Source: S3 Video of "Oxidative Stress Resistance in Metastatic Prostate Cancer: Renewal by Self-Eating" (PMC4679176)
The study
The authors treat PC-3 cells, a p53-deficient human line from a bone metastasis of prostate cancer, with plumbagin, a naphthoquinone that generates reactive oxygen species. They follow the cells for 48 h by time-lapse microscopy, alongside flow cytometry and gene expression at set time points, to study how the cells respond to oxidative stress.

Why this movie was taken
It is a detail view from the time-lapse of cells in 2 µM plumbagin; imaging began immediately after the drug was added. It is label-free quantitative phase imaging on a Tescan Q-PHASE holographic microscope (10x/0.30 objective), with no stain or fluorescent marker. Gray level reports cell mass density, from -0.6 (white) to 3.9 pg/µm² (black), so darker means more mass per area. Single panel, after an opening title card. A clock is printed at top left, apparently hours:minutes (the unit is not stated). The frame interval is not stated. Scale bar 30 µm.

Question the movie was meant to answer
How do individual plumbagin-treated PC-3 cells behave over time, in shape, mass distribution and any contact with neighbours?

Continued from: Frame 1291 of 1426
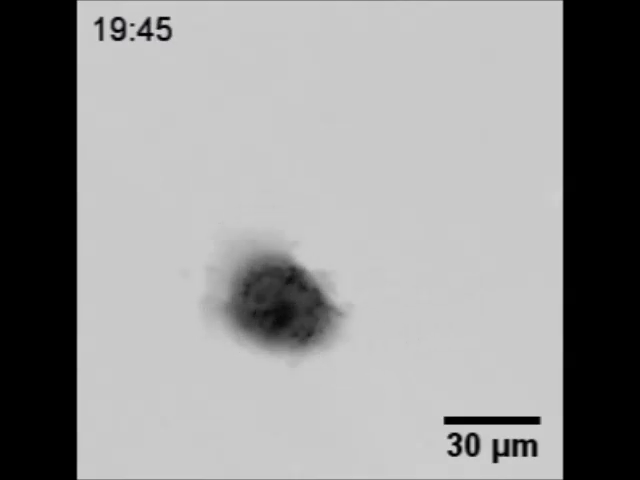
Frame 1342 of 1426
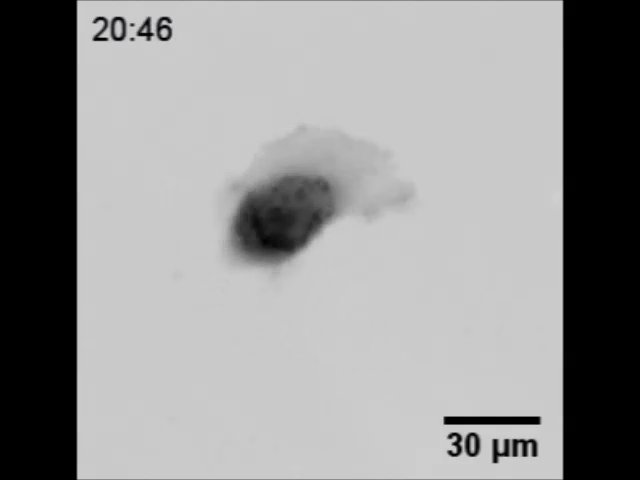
The host recovers from its compact state and changes direction repeatedly before one front wins, so that rounding was not terminal. By 19:55 it spreads a broad lamella, and by 20:06 a second one extends from the opposite end. The first end withdraws by 20:16, then regrows by 20:24, stretching the cell between two sheets. By 20:34 the second end has pulled in. Until then the body makes only about 10 µm of net progress, but it advances a further 15–20 µm by 20:46 behind a curved front. Competing actin fronts, with contraction and adhesion release at the loser, would explain this.

No rimmed residuum reappears, but a pale knob stays attached to the flank where the streak ended earlier. It shows at 19:52, extends on a dense base at 20:16, shortens, and is plain again at 20:39. A host fibre would be unlikely to keep one site while fronts come and go, so this is probably the collapsed residuum, partly hidden when lamellae cross it. Its small size leaves room for partial loss or uptake. When stretched, the host again shows two paler ovals with dense material between them, supporting two nuclei.

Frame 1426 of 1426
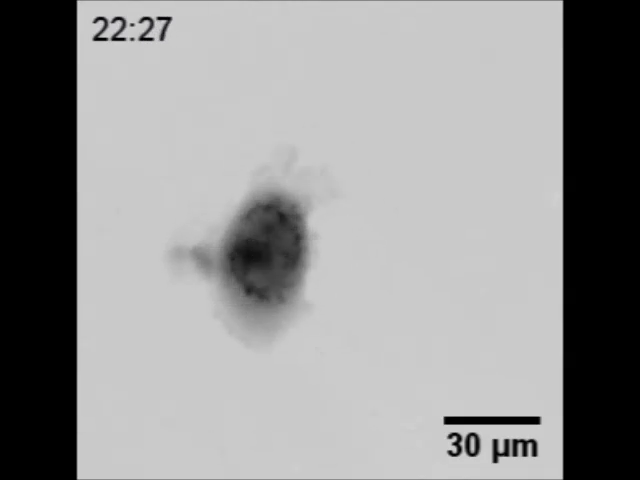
The host loses its steady circling: over about 1.7 h it moves only about 14 µm net, as lamellae compete at its two ends. At 21:04 a broad sheet spreads opposite the old front; by 21:18 the old end leads again, and from 21:54 sheets persist at both ends. Balanced actin fronts would cancel the traction. By 22:27 both are reduced and the body is compact and denser, probably through actomyosin contraction. Earlier contractions reversed, so the ending does not show death. Host and remnant together now hold about 1.9 ng of dry mass, up from 1.6 ng at about 13:00. The growth is probably continued synthesis by the host.

The pale knob on its denser neck keeps its place on the flank and reaches about 15 µm. It is probably the shrunken or folded residuum, so at least part of the ghost has never been taken in. A dense body near its base, between paler areas, may be ingested material or clustered host organelles.

The movie thus supports a motile, growing host outliving a target reduced to a pale remnant, without evident complete fusion. Full engulfment and digestion remain unproven.

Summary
Two neighbouring plumbagin-treated PC-3 cells diverge: one stays motile and gains mass while the other is reduced to a ghost. At 00:00 a large, spread host lies against a denser target. Within minutes the target retracts, overlaps the host's nuclear region until 00:18, then shifts to its flank. The host's lamella rings it by about 00:51, and by 01:27 the target is a compact rounded body. The host then contracts until about 03:00 and repolarizes, with a broad front by 05:21.

From about 06:40 a dilute sac swells at the host's margin, reaching 25–30 µm. It is labelled at about 08:20, apparently as the target dying by oncosis. Granular material emerges beside it from 08:15 and by 11:51 is a pale, rimmed residuum, while the sac fades by 13:40. Until about 19:00 the host circles in one direction, probably through biased actin assembly, repeatedly covering, exposing and towing this ghost. The ghost is then compressed into a small knob that probably stays on the host's flank to the end. Steady circling gives way to competing lamellae, and the host is compact at 22:27, without evidence of death.

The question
The movie answers this partly. It shows clearly that one treated cell stays contractile, motile and attached to its neighbour for over 22 h, while that neighbour is reduced to a low-mass remnant (frames 181 to 358, then 922 to 1426). Lamellar encirclement is clear, but complete engulfment is not: a projected view cannot separate internalization from stacking, and the ghost reappears after being covered (frames 814, 1039 and 1207). Its separate outline argues against complete fusion, though not against limited membrane continuity or transfer of contents. Digestion is not shown. Total dry mass stays near 1.6 ng from 01:45 to about 13:00, then rises to about 1.9 ng. Oncotic cells elsewhere in the study lose about half their mass, so here the target's contents may have been retained or taken up, or a loss offset by host growth. Plumbagin's role cannot be judged from one pair: in the study's untreated clip, similar granular ghosts also lie against living cells.

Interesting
1. The host circles in one direction for about 11 h, pausing and surging, and then stalls between opposed lamellae. The tethered ghost may bias its polarity, or the cell may have an intrinsic turning bias. The motion is clear; the cause is a guess. Cutting the tether by laser, and tracking untreated and unpaired cells, would test it.

2. The target's remnant stays attached for hours while its attachment slides along the host's edge. Persistent adhesions, a membrane bridge or an incomplete engulfment cup could hold it. I am confident of the attachment, not its nature. Differently coloured membrane and cytosol labels in the two cells, with confocal and electron microscopy, would distinguish these.

3. The sac and residuum together hold only about half of the target's starting mass, yet the pair's total does not fall. I am fairly confident that the sac is the target's, because oncotic cells in the same drug make the same sac beside a granular core. Where the rest of its mass went is open. A cytosolic dye in the target alone, with propidium iodide, would show whether contents leak out or pass to the host.

